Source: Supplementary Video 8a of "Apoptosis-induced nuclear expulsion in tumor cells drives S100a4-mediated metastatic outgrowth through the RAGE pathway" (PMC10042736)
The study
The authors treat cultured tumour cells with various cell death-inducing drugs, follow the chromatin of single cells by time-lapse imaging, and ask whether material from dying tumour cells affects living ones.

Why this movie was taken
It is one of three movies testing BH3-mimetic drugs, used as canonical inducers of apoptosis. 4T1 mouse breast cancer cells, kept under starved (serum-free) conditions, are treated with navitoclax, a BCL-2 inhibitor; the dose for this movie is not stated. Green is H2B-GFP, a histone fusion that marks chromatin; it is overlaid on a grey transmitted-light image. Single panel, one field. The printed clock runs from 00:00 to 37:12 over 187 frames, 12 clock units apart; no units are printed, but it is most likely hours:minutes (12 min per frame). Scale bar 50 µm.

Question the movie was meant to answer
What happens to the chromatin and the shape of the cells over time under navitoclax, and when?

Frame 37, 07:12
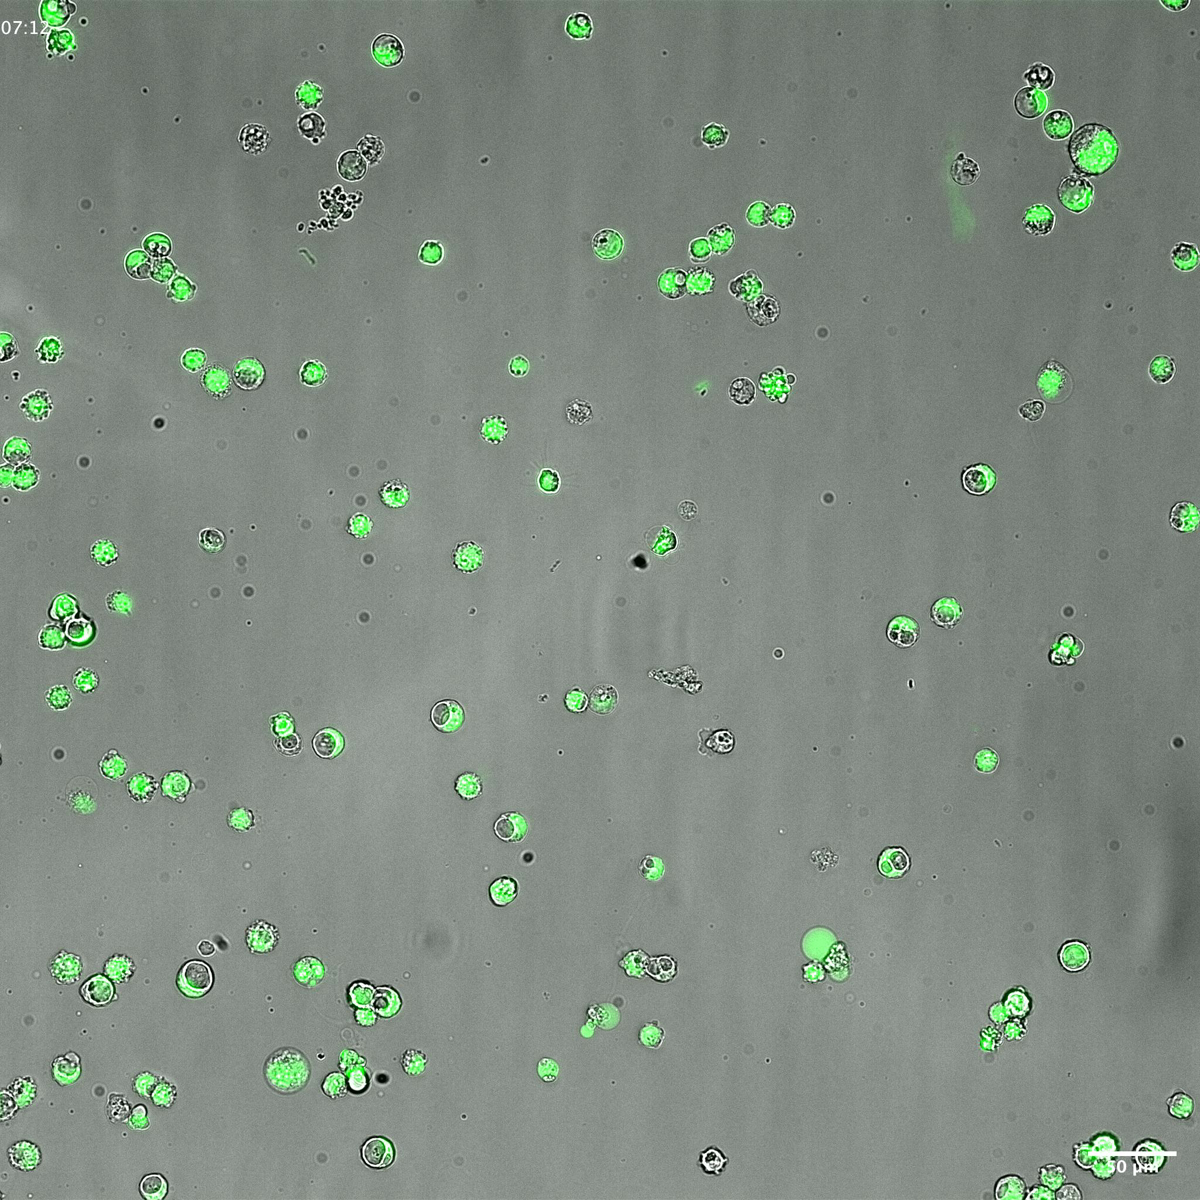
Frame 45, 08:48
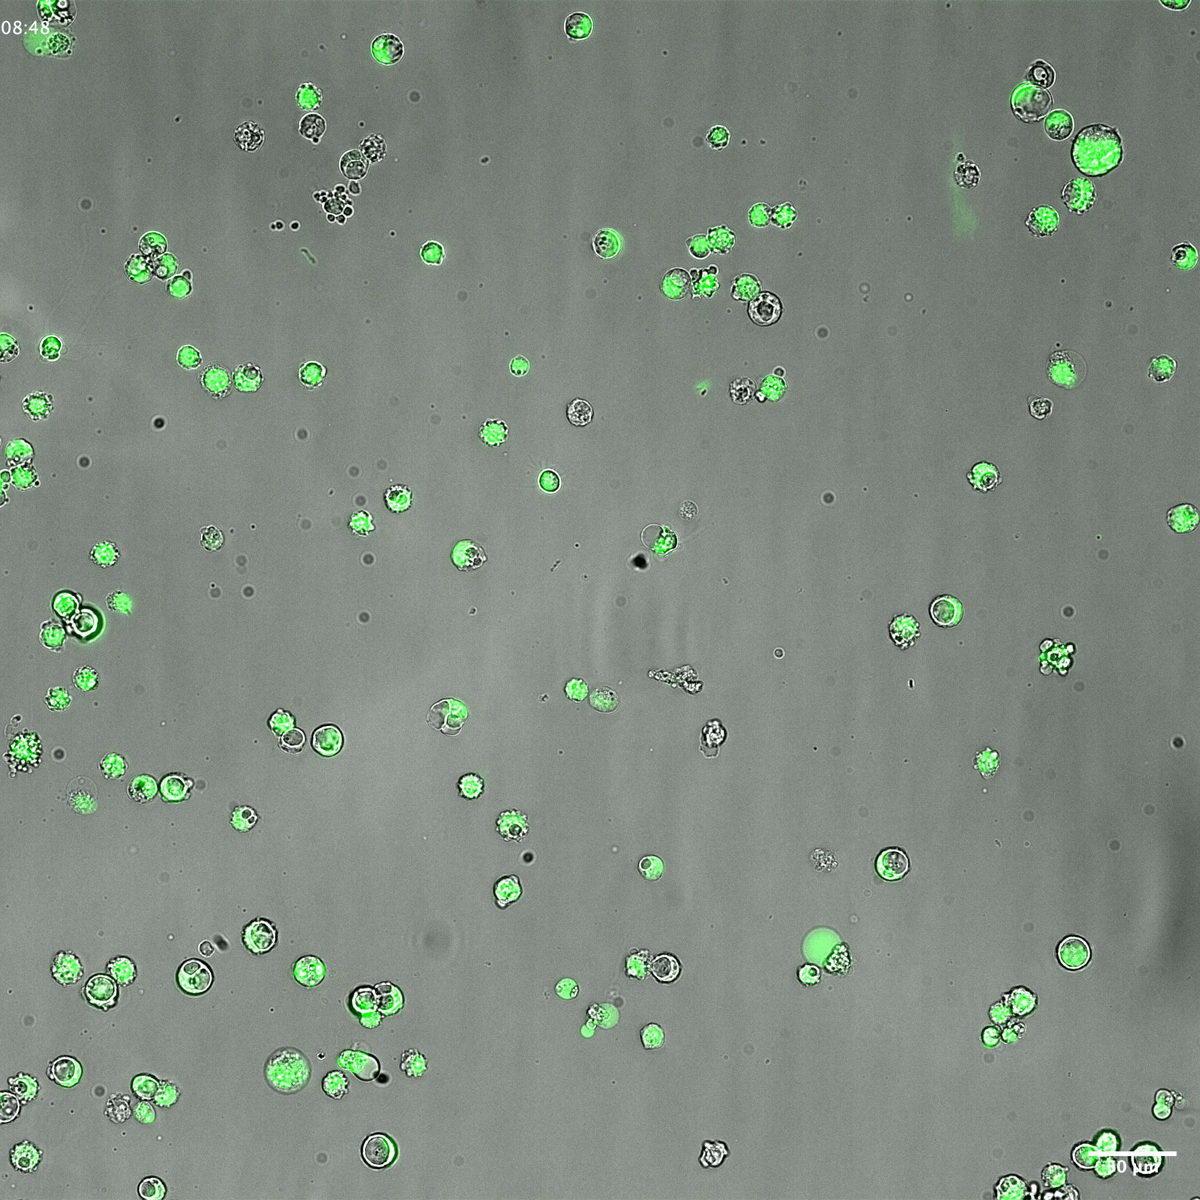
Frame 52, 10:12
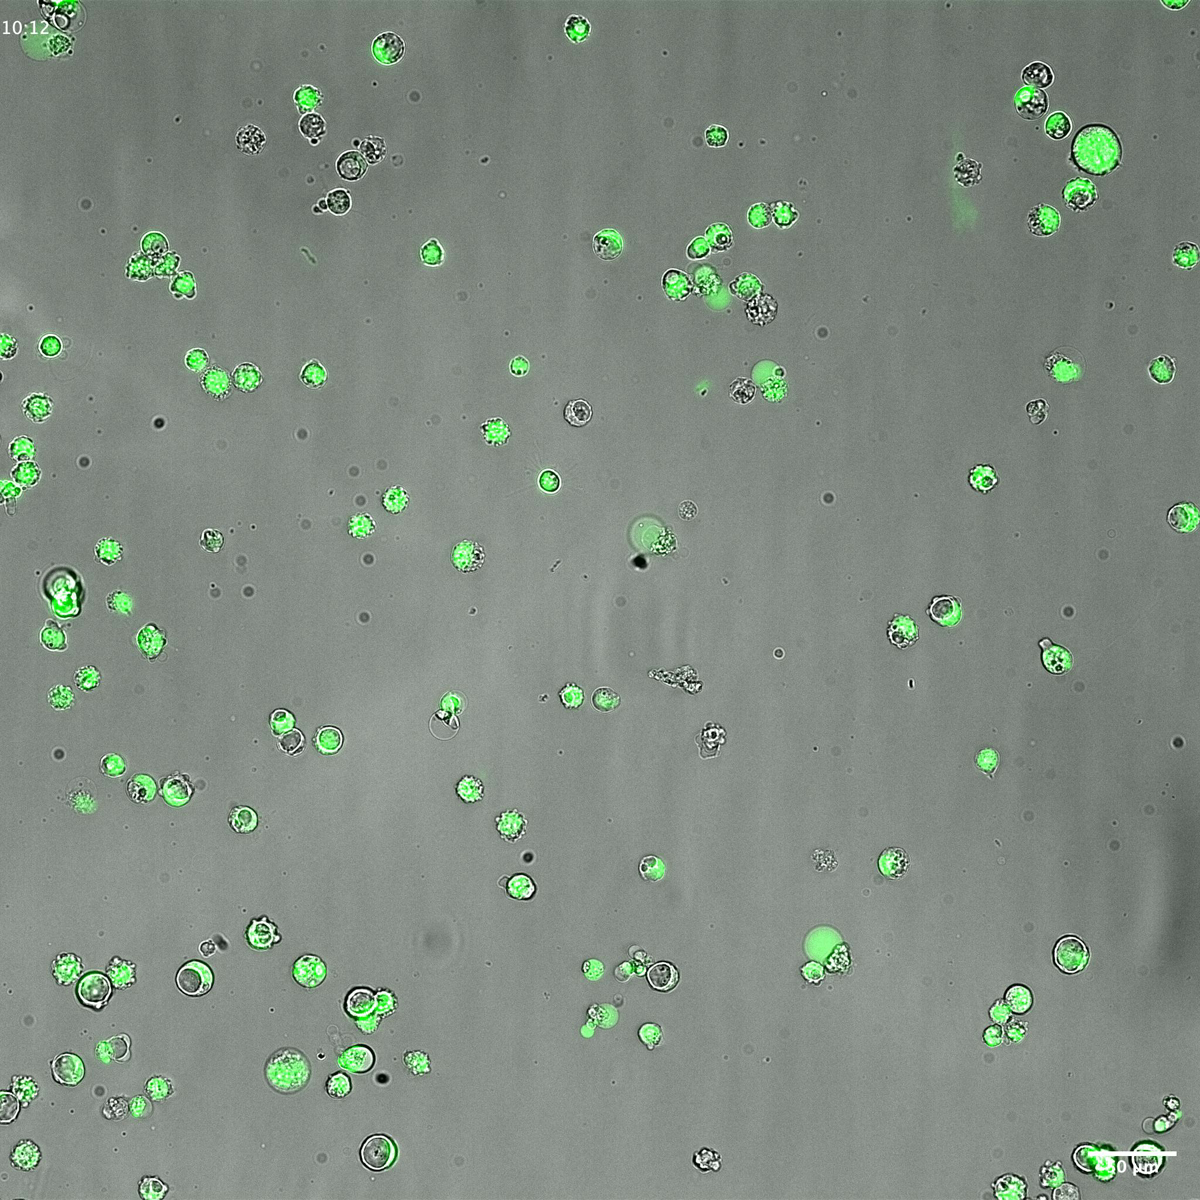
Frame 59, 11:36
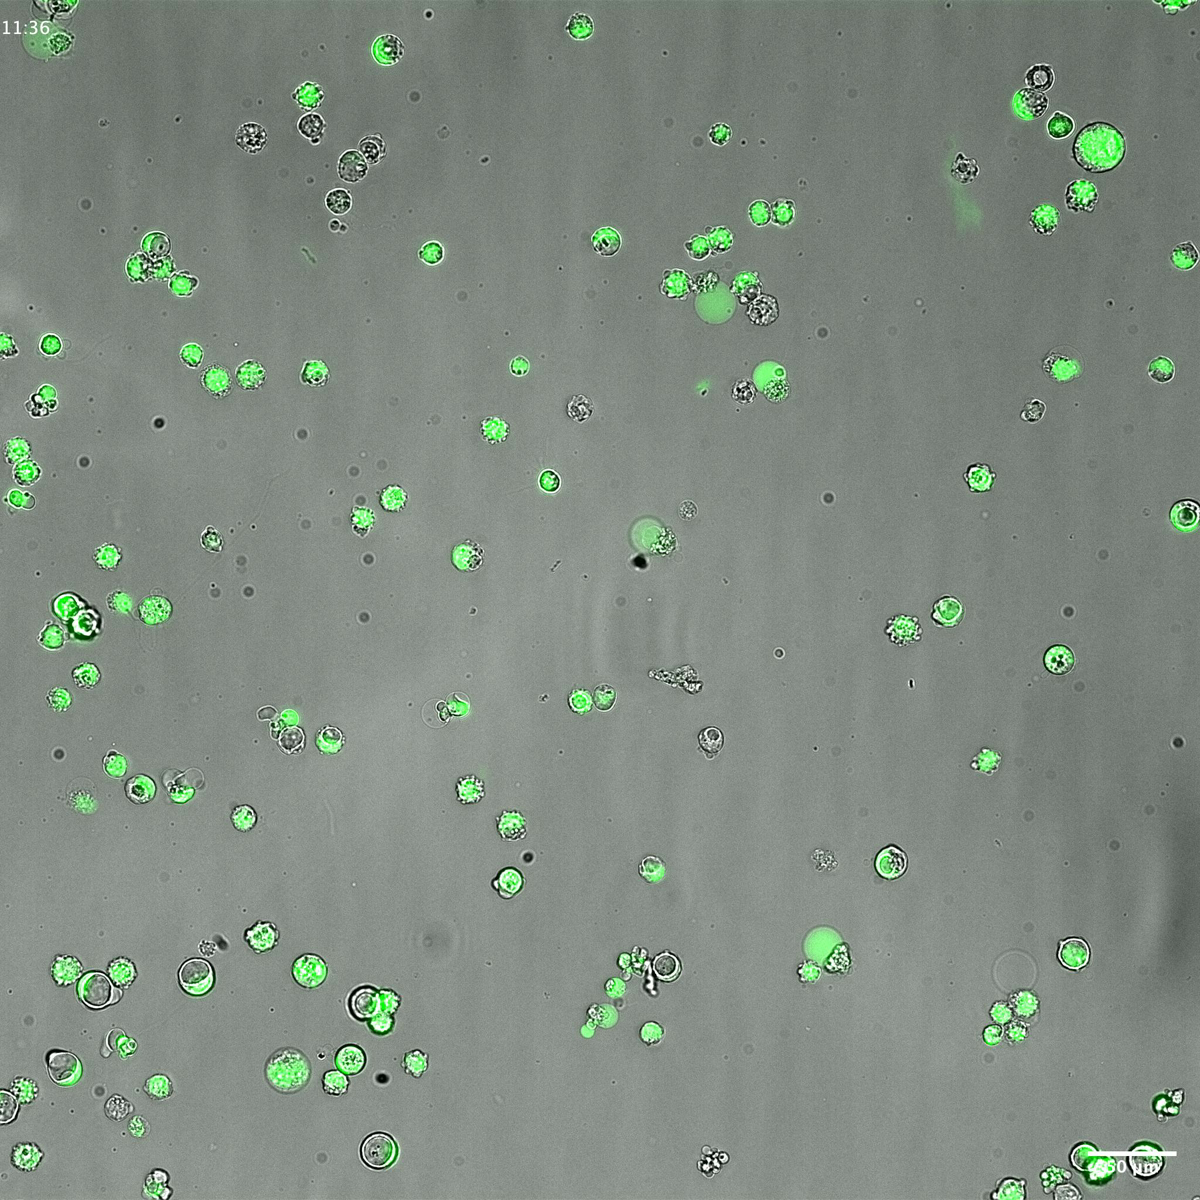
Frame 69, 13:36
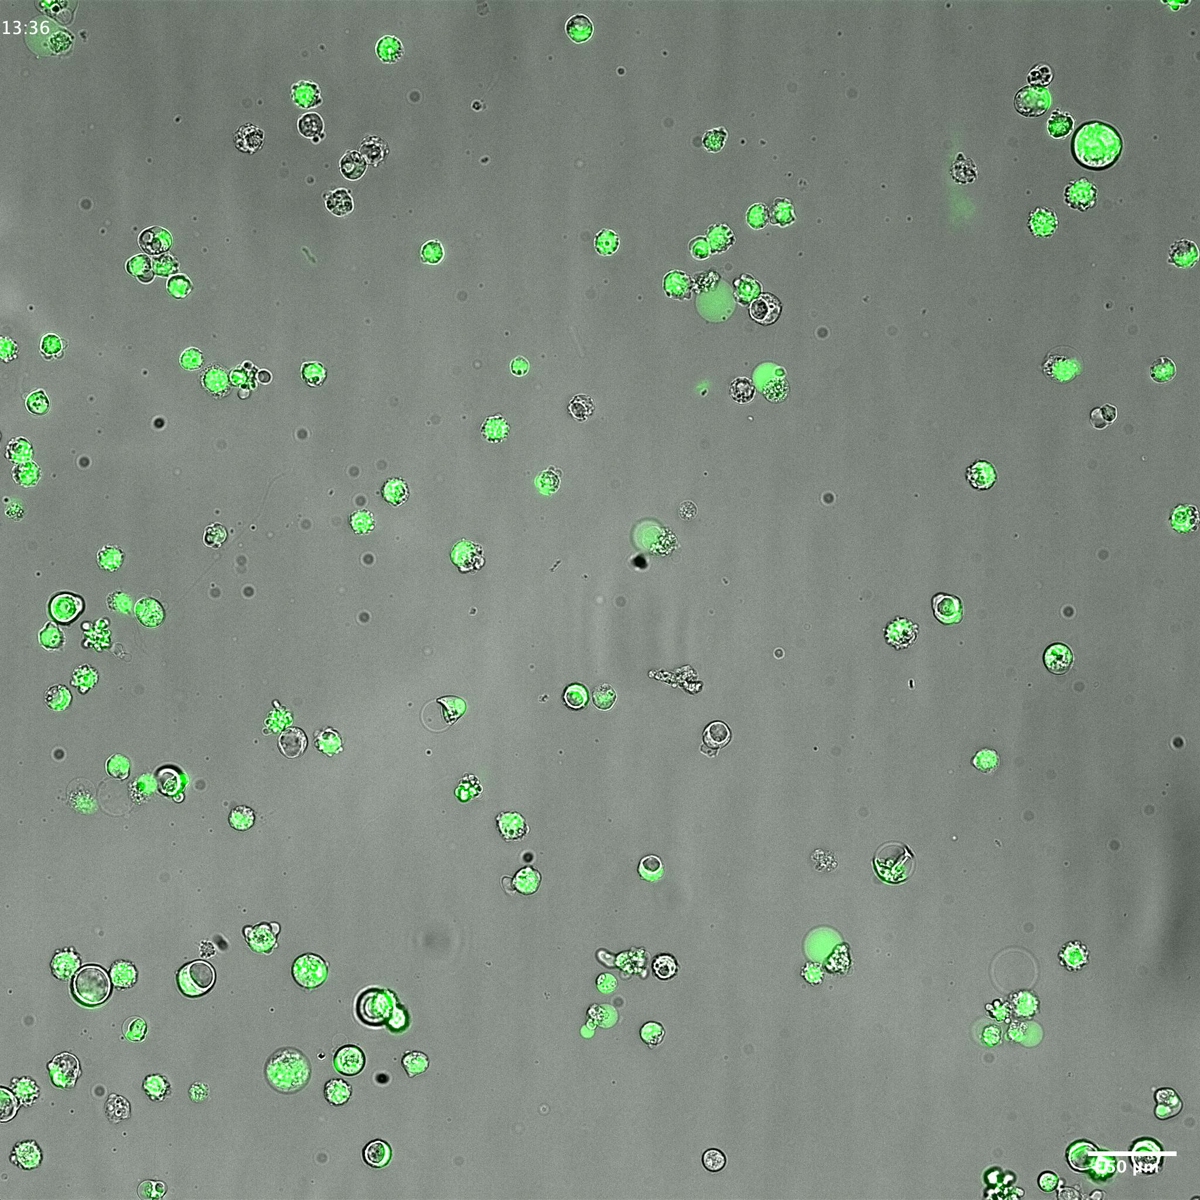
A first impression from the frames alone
Grape-like apoptotic cells pull their lobes back into a smooth sphere, then expel chromatin hours later. Seen: three cells that look fully fragmented become smooth spheres with mottled or broad H2B-GFP, keep that shape for about 1-6 hours and then lose their label within one or a few frames. Established: apoptotic blebbing needs ROCK1-driven actomyosin contraction, and classical apoptosis ends in separate bodies. Inference: the lobes stayed connected; loss of contraction or ATP lets them fuse back, and a later trigger such as calcium entry activates chromatin decondensation. A quiescent late-apoptotic sphere could easily be scored as a recovered or living cell in endpoint assays.

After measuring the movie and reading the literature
Lobed dying cells can reround before bursting
In cultures of mouse breast cancer cells treated with an apoptosis drug, 7 of 12 grape-like dying cells followed forward pulled back into a round shape, and all but one of those seven were then seen to burst or lose their chromatin label.

What could not be tested comes first. No movie carries a reporter for ATP, calcium, caspase or membrane leakage, and the knockout movies opened show fluorescence only. Why the cells reround, and whether this needs Padi4, stays open.

The shape change itself is real. The first reader named three cells that break into grape-like lobes, become smooth and later lose their chromatin label. All three do. They stay smooth for about 6.3, 1.4 and 1 h. Drift is small and identity secure.

Choosing cells because they burst could mislead, so I also followed lobed cells forward. Of 12 clearly lobed or irregular cells, 7 rounded up and 5 burst without doing so. Six of the 7 rounded cells then burst or lost their label; one was still round at the end of its strip. Working backward from 20 expulsions gave about half and half. Rounding is a common route, not a required step. It recurs with venetoclax and S63845, in selected cells.

Some early claims had to shrink. In the first two cells the interior became almost still on rounding, correlation rising from about 0.24 to 0.82. Across 13 usable cells in three movies motion fell in 11, but only 7 were nearly still, and two did not change. Swelling before the burst exceeded 5% in only 3 of 11. Area fell on rounding in 8 of 9, which argues against lobes being inflated away. Several cells bleb again briefly just before bursting, so they have not simply run out of energy. A sharp rim held to the last frame in the right cell, but declined beforehand in the lower-left one.

The best reading is late apoptosis with incomplete disassembly: joined lobes relax back, then the body ruptures and chromatin escapes. Loss of contraction is plausible but unproven.

The source paper reports fragmentation, a delay and then expulsion, including frames at 10 and 16 h under Raptinal, average calcium curves, chelator effects and a pathway diagram. I found no mention of rerounding in those figures or passages; the supplementary PDFs were not opened. Fluorescence tracks agree that expansion is rare without caspase-3 or Padi4, 1 of 41 and 1 of 47 against 12 of 48, with doubtful tracks among the 12. A quiet stage after blebbing and lysis after blebbing are already known; blebbishields also reround but survive.

Verdict: a confirmed, optional intermediate in a known death sequence, useful mainly as a caution for endpoint scoring.

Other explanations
1. Blebbishield- or anastasis-like rebuilding, with survival. For: late blebbishields are smoother; pre-burst reblebbing shows some activity remains; F29 had not burst. Against: 6 of 7 forward-followed rounded cells burst or lost label. No spreading or division seen, but this was not searched systematically. About 8%.

2. Osmotic inflation irons out the lobes. Against: area fell on rounding in 8 of 9, and only 3 of 11 grew more than 5% later. For: one cell (8c 307,326) rose. About 10% as the cause of rounding. Swelling as the cause of final rupture is weakly supported here.

3. Dynamic, non-apoptotic blebbing in detached starved cells. For: cells bleb on and off before lobing and some bleb after rounding. Against: the chromatin goes into lobes and most end in lysis. About 7%.

4. Tracking mix-up. Against: dense frame series and low drift. Under 2% for the three cells; higher for sampled census strips.

5. Focus or rotation. Against: 32 consecutive smooth frames, solidity 0.95-0.98 in most. Under 2% for the right cell.

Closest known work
Nearest opened: PMC10042736 itself: same cells and the same order of fragmentation, delay and expulsion. Left as new: the rerounding of the cell body in the gap, its variable presence (7 of 12) and duration in three cells.

PMC5216131 (passages opened): blebbing, then swelling and lysis through caspase-3-cleaved DFNA5/GSDME; null cells go to small bodies. Same: blebbing cells lyse without disassembling. Differs: ballooning is stressed there, while swelling was weak here (3 of 11).

PMC2363987 (passages opened): stage III cells cease blebbing and are shrunken or in bodies. Same: a quiet, smaller stage after blebbing. Differs: not followed to chromatin release.

PMC4876976 (passages opened): blebbishields rebuilt from apoptotic bodies; they survive, most of these burst.

PMC12697764 (passages opened): HeLa blebbing then secondary necrosis, with navitoclax plus S63845 as reference; rerounding not found in the passages returned.

Seen only in search results: PMC10329692, PMC6288192, PMC12401683.

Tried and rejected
First crops misplaced by sheet titles. Plume detector: 133 hits, 61 after removing duplicates, many from one drifting ghost; it missed two of the three target cells, so it gives no rate. Left-pair mask merged with its neighbour and was discarded.

My first draft called the stage nearly motionless and swelling from two cells. Extending to more cells weakened both: 7 of 13 nearly still, 3 of 11 swelling by more than 5%. One of 14 cells was dropped (main 805,970, tracked onto a ghost), and several masks in crowded areas have low solidity, so area was judged only where usable. Solidity barely separates the rounded stage from the earlier one in most of these cells; roundness there rests on the eye. Rounded windows were set by eye from strips. I also first claimed that no rounded cell resumes blebbing for long; short reblebbing is seen but was not counted systematically.

Controls, fluorescence only: punctate-to-diffuse expansion in 12 of 48 tracks WT, 1 of 41 caspase-3 KD, 1 of 47 Padi4 KO. Agrees with the paper, but some WT hits look like track swaps, display scaling differs, and it does not test shape. No untreated movie was examined.

